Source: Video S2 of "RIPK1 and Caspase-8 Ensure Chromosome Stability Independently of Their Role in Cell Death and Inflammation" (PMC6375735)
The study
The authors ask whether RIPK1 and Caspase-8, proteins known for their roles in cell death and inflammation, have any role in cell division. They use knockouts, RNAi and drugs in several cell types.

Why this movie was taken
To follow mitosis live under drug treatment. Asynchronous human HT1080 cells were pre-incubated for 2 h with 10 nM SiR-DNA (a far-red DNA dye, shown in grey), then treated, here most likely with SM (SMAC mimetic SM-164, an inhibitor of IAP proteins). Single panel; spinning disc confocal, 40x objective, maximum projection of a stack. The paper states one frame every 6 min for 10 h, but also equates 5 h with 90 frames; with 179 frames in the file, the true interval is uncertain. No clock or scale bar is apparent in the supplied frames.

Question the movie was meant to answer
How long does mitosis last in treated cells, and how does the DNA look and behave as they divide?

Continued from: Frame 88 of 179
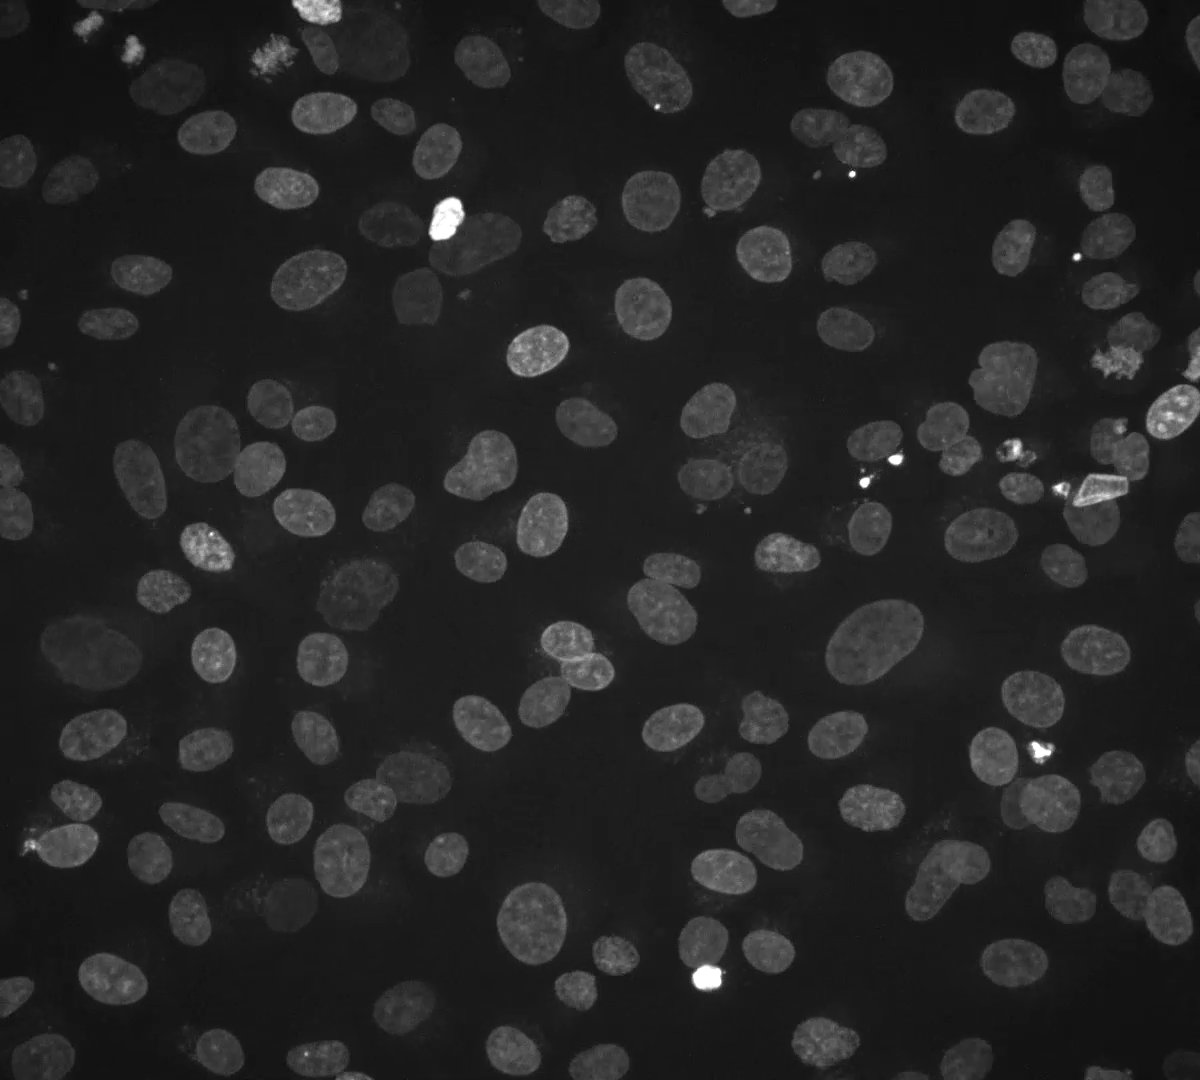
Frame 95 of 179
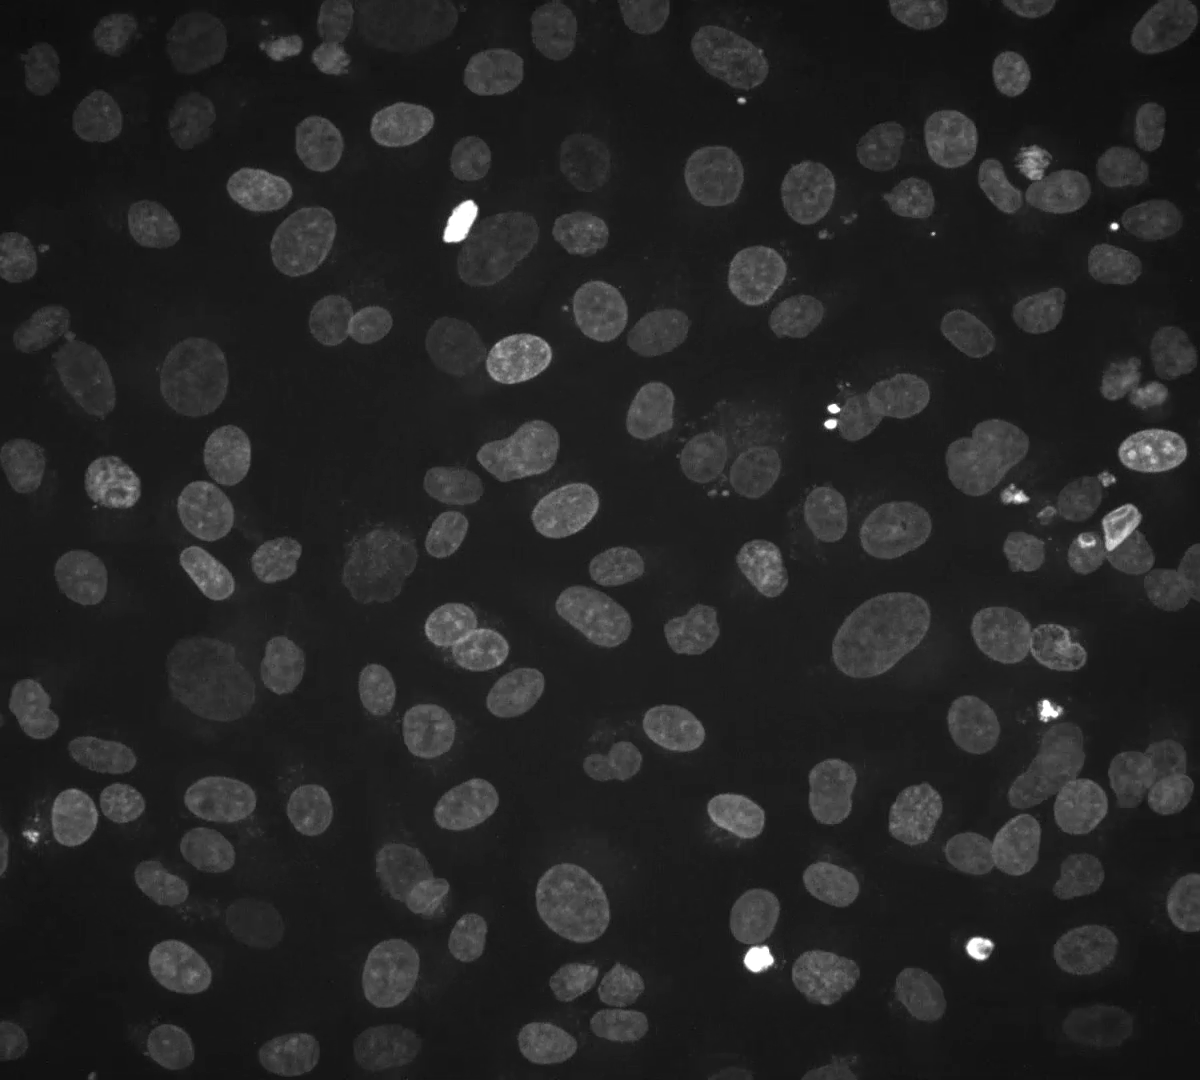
Anaphase onset remains prompt in most cells I can follow. The upper-left cell with radiating chromosome arms at frame 88 gathers its chromatin by 90 and shows two masses at 91, now apart and expanding. The right-edge cell waiting at 88 parts at 89, 8 frames (27-48 min) after it condensed, so its wait was no arrest. Several chromatin strands stretch between its sets at 89, and its two small nuclei are now lumpy at the edge. Entangled or unaligned chromatids probably explain both. In the upper right, a nucleus condenses by 91 and holds a frayed plate, still undivided.

One right-hand nucleus, smoothly oval through 93, becomes notched with DNA concentrated at its rim by 94-95. Other nuclei here passed through the same rim-bright stage just before envelope breakdown, so prophase is likelier than early death.

The low daughters are still angular and folded, long after anaphase. The likely match to the cell that left mitosis undivided is now creased, perhaps reflecting abnormal reassembly. The granular lower nucleus stays intact.

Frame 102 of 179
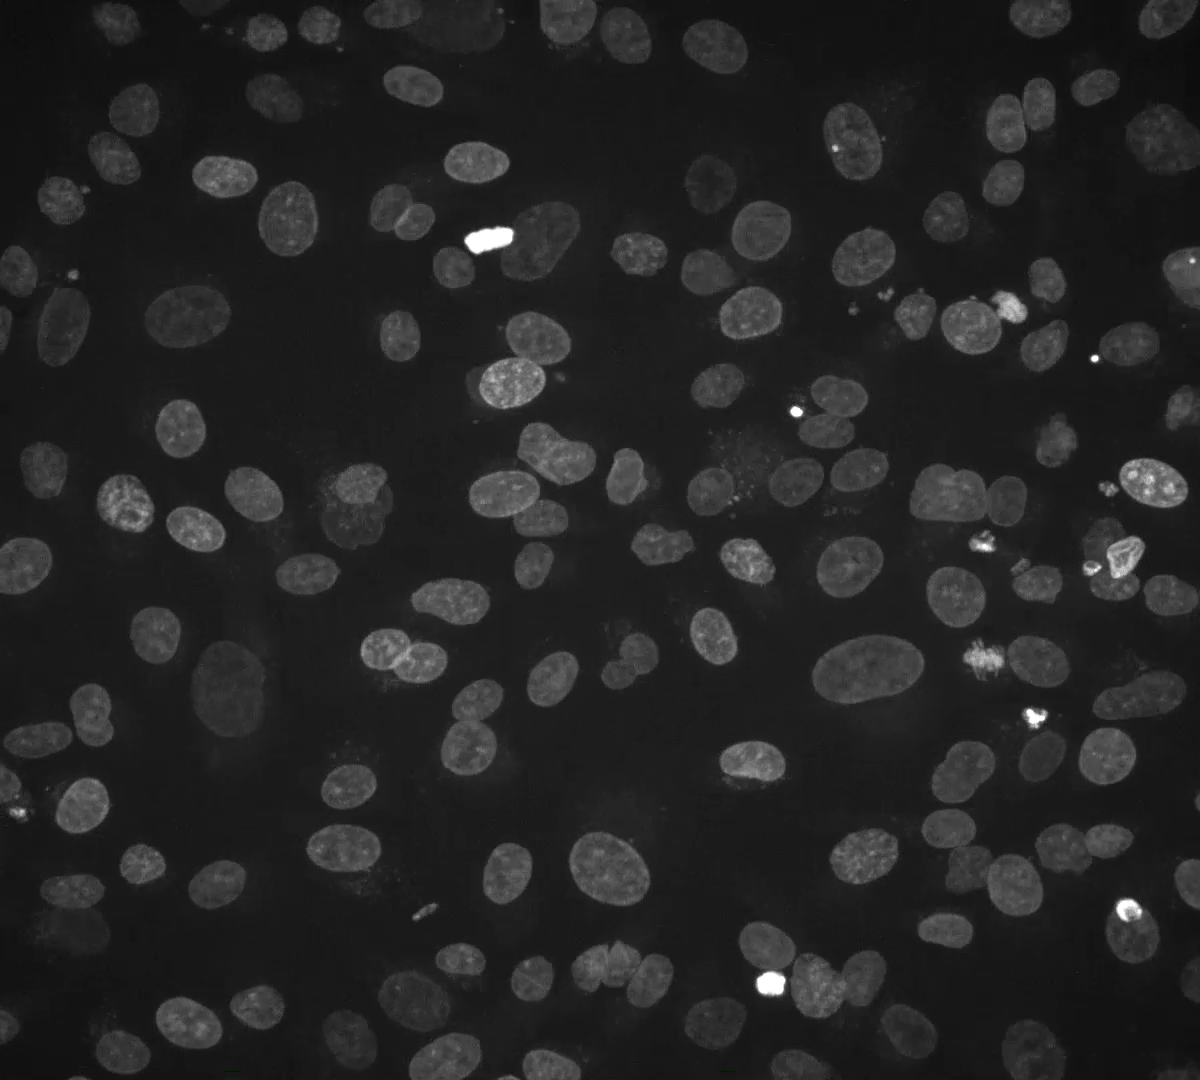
Two cells on the right are held before visible anaphase, although neither wait yet amounts to a firm arrest. The nucleus with rim-concentrated DNA at frame 95 was in late prophase: its chromatin gathers into a ragged mass at 96 and shows protruding arms by 97. A broad plate-like arrangement at 99 remains frayed and undivided now, 6 frames (about 20-36 min) after condensation. Unaligned chromosomes may be sustaining checkpoint signalling, though a tilted plate could also look ragged.

The upper-right cell, condensed since about 91, keeps a frayed plate with projecting arms until 99. It then collapses through a wedge at 101 into one smoother, compact mass with no visible sister, at least 11 frames (about 37-66 min) after condensing. The isolated left-hand cell took the same route at 69-71, which favours exit without segregation, though early death remains possible.

In contrast, the upper-left daughters have become small, rounded nuclei, consistent with successful reassembly. The low daughters remain angular and pressed together, while the granular lower nucleus still has not entered mitosis.

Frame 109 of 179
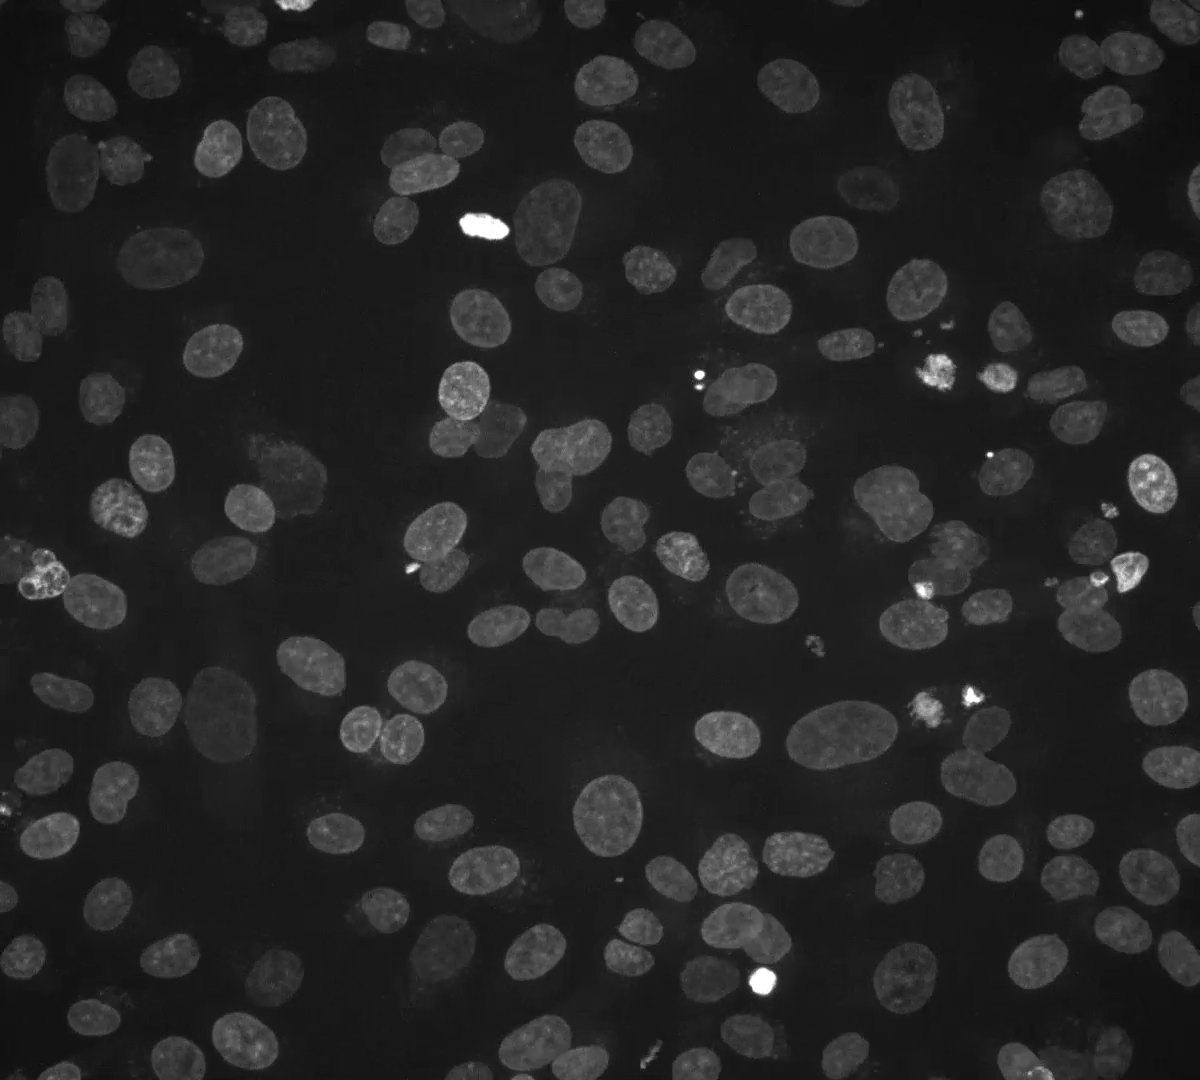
Checkpoint release is now clearly slow in one cell. The right-hand cell condensed since frame 96 still has ragged, unseparated chromatin after 13 frames (about 43-78 min), whereas faster neighbours separated theirs in 5-9. Unattached or unaligned kinetochores are probably sustaining its delay, although early death is possible and the cause cannot be assigned to the drug without the control.

The upper-right cell takes another course: its compact mass settles by 104-105 into one small, rough nucleus. That nucleus carries about the same SiR-DNA signal as the whole plate did at 92-94, whereas a true daughter takes about 0.6. Both chromatid sets were therefore probably kept, packed into a compact nucleus, which argues against a lost or hidden sister. The nucleus beside it enters mitosis, coarsening by 106-108 and becoming a ragged cluster now, consistent with envelope breakdown.

The low daughters are less angular and visibly separate, arguing against a persistent thick bridge. A cluster of bright rimmed lobes enters at the left edge, either a multilobed nucleus or fragmenting chromatin in a dying cell. The granular lower nucleus stays intact.

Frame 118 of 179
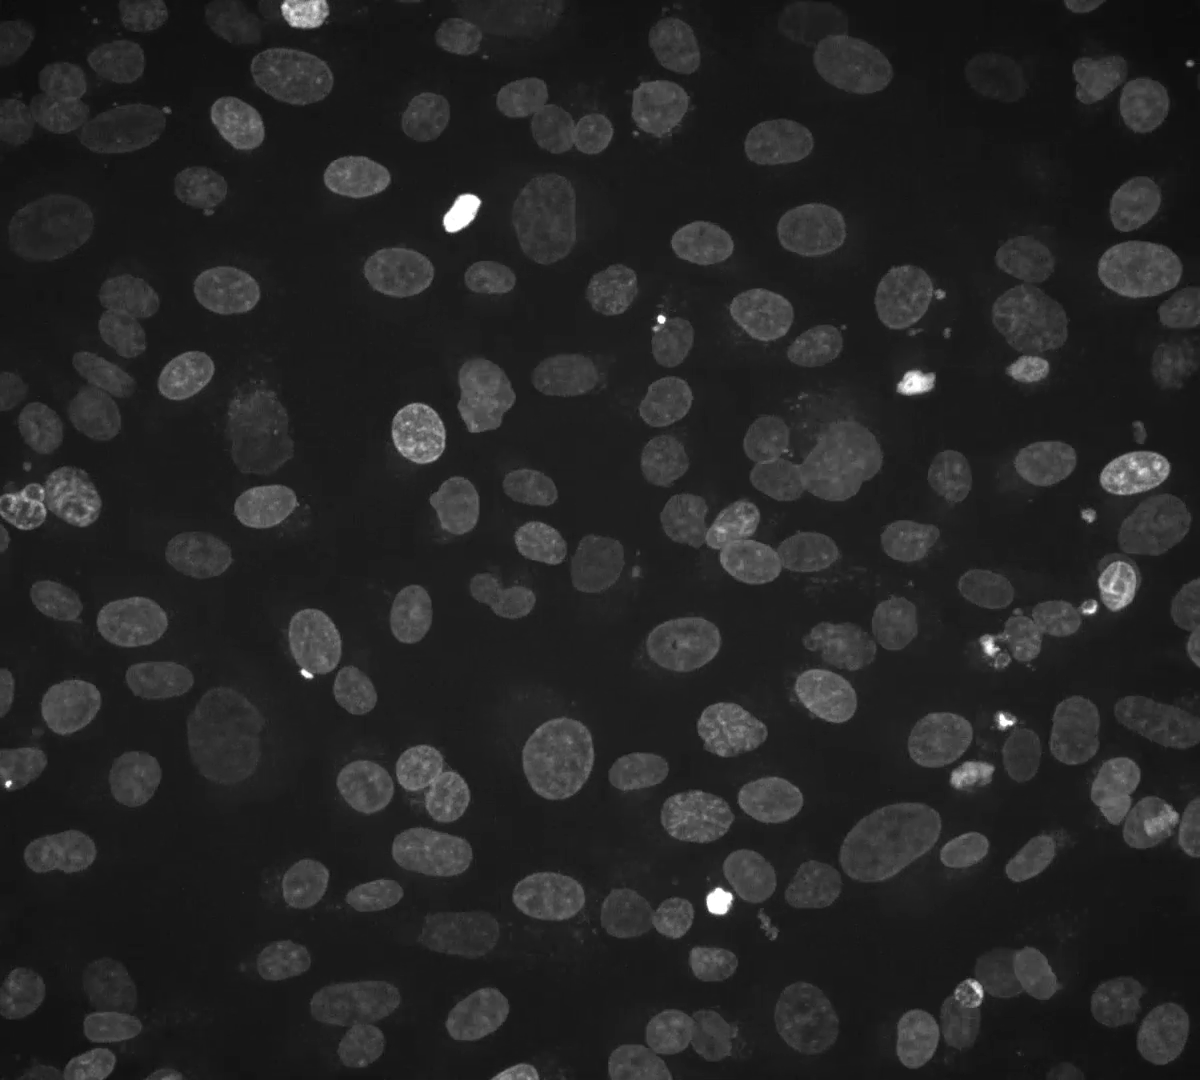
The slow right-hand mitosis is now losing its prometaphase appearance without a visible segregation. Its chromatin, condensed since frame 96, is still ragged at 113, then settles from 115-116 into one compact, oblong, granular mass with no identifiable sister after 22 frames (about 73-132 min). The cell may be slipping out of mitosis or dying, but an aligned plate seen obliquely is not excluded. The cell above it, ragged at 109, aligns a plate with projecting arms at 112-115. No anaphase follows: the plate is drawn into an irregular streak at 116-117 and is now a single tight, bright mass. This resembles the wedge-like collapse of the earlier undivided cells and suggests that it too leaves mitosis unsegregated, though early death is possible.

The low daughters move well apart and round up individually, further weakening the idea of a persistent bridge. The tightly apposed nuclei still turn as a pair, consistent with a binucleate cell. Two granular nuclei in the lower culture keep thread-like chromatin within intact outlines, so neither has visibly passed envelope breakdown. A prolonged prophase-like state is possible, but texture alone cannot establish it.

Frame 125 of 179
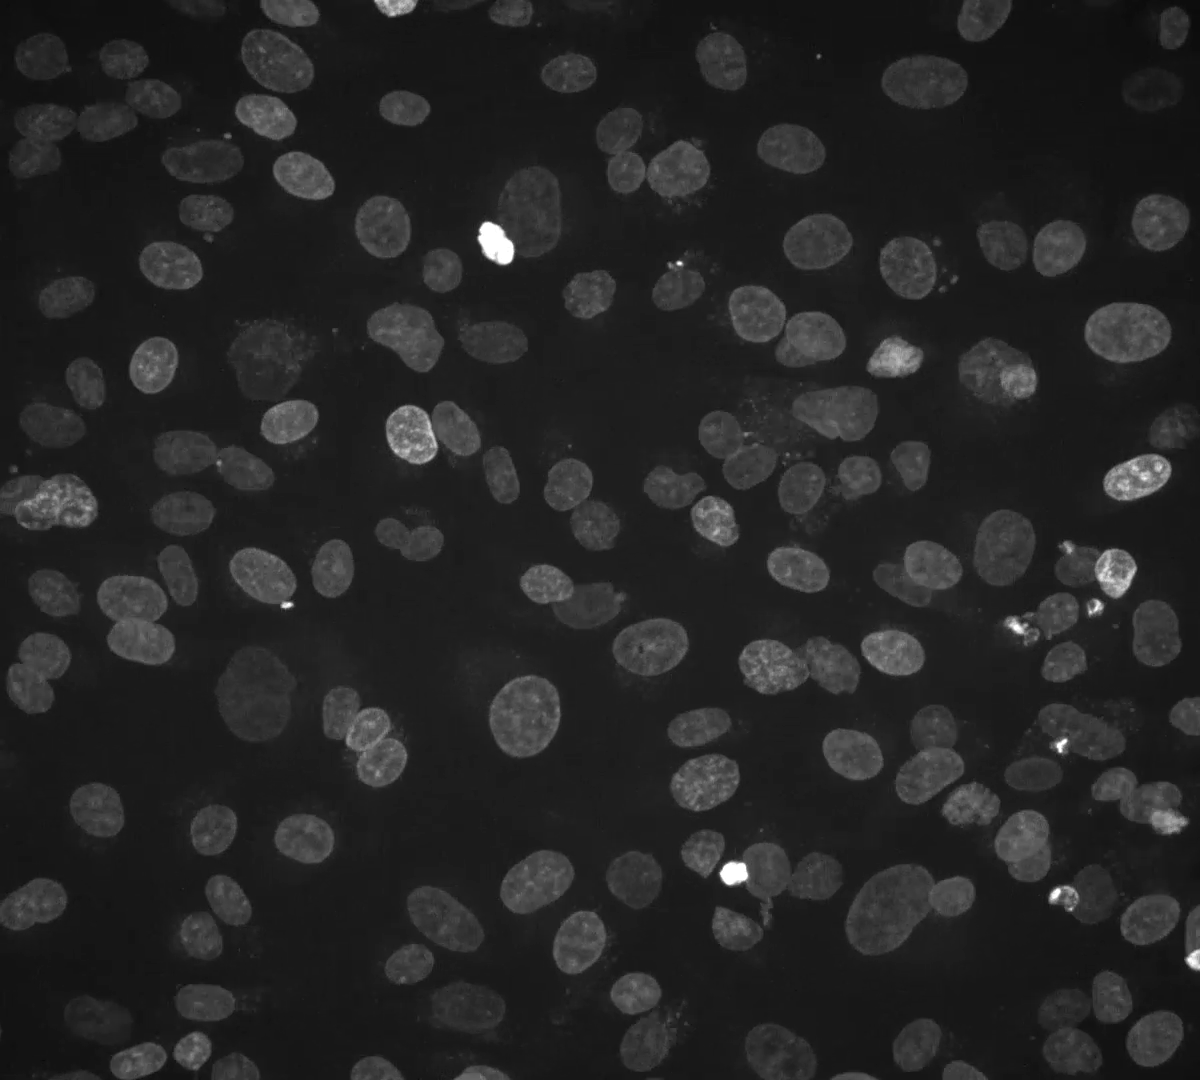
Two slow mitotic cells now seem to be returning to interphase without any visible division. The right-hand cell, condensed since frame 96, spreads from its oblong bar into a rough, rounded mass by 121. It is now one lobed, dimmer body of nuclear size, about 97-174 min after condensing. Its fading favours slippage, with the envelope re-forming around unsegregated chromosomes, although a face-on rosette still in mitosis could look similar. The cell above it, tight and bright at 118, loosens from 121 into a single coarse, dimmer mass. This mass holds at least as much SiR-DNA signal as its plate did at 110-114, so a hidden daughter is unlikely and both chromatid sets probably stayed together; early death remains possible.

Near the right edge, a third cell, rim-bright in prophase at about 115, keeps a frayed chromosome plate over a neighbouring nucleus from 119 to 124. Chromosomes protrude at 123; it is now more compact, with anaphase not yet apparent, so checkpoint signalling may still be active.

The two granular lower nuclei remain intact, further weakening the idea of prophase, and the apposed pair stays together.

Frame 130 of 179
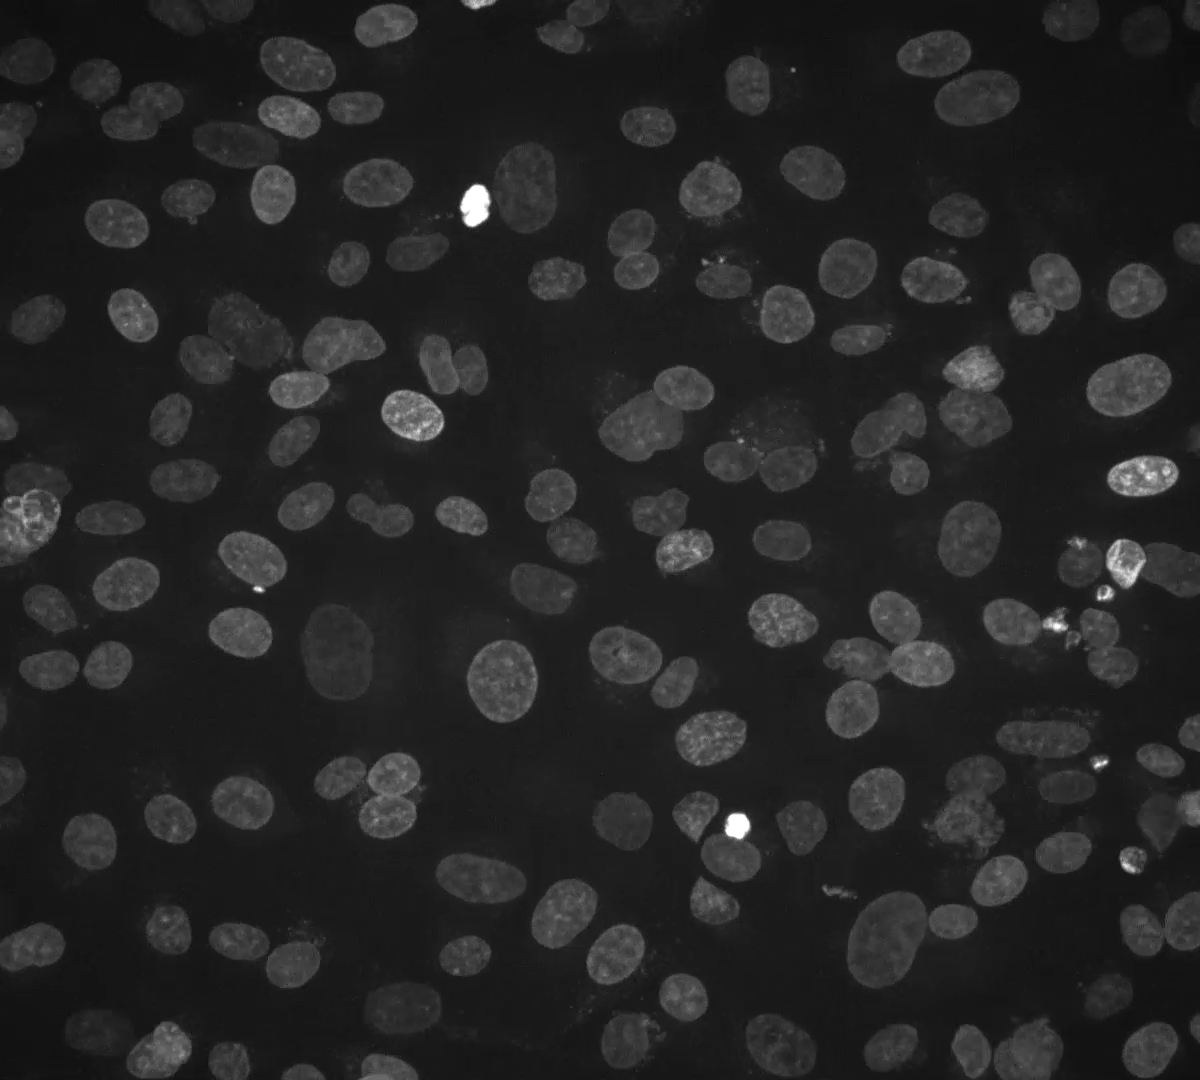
Exit from mitosis dominates this interval, and I can find no clear new prometaphase. The cell near the right edge leaves its checkpoint and enters anaphase at frame 126, about 11 frames (37-66 min) after prophase. Segregation is faulty: its two chromatin masses form a dumbbell at 126 and stay joined by a DNA thread at 127-128, a chromatin bridge. Entangled or incompletely resolved sister chromatids are the likely cause.

The slow cell above the middle right still has a single coarse, streaked and dimming chromatin mass, further supporting exit without visible segregation. The cell condensed since 96 spreads from about 127 into a loose, ragged body with specks around it. That makes a compact rosette unlikely, but it is not a smooth re-formed envelope either. A lobed or micronucleated nucleus, or early death, could explain it.

Two touching nuclei at the left move apart, so contact alone does not show binucleation. The rings at the left edge persist as connected rimmed lobes, which favours a multilobed nucleus over rapid fragmentation in death. The granular lower nuclei remain intact.

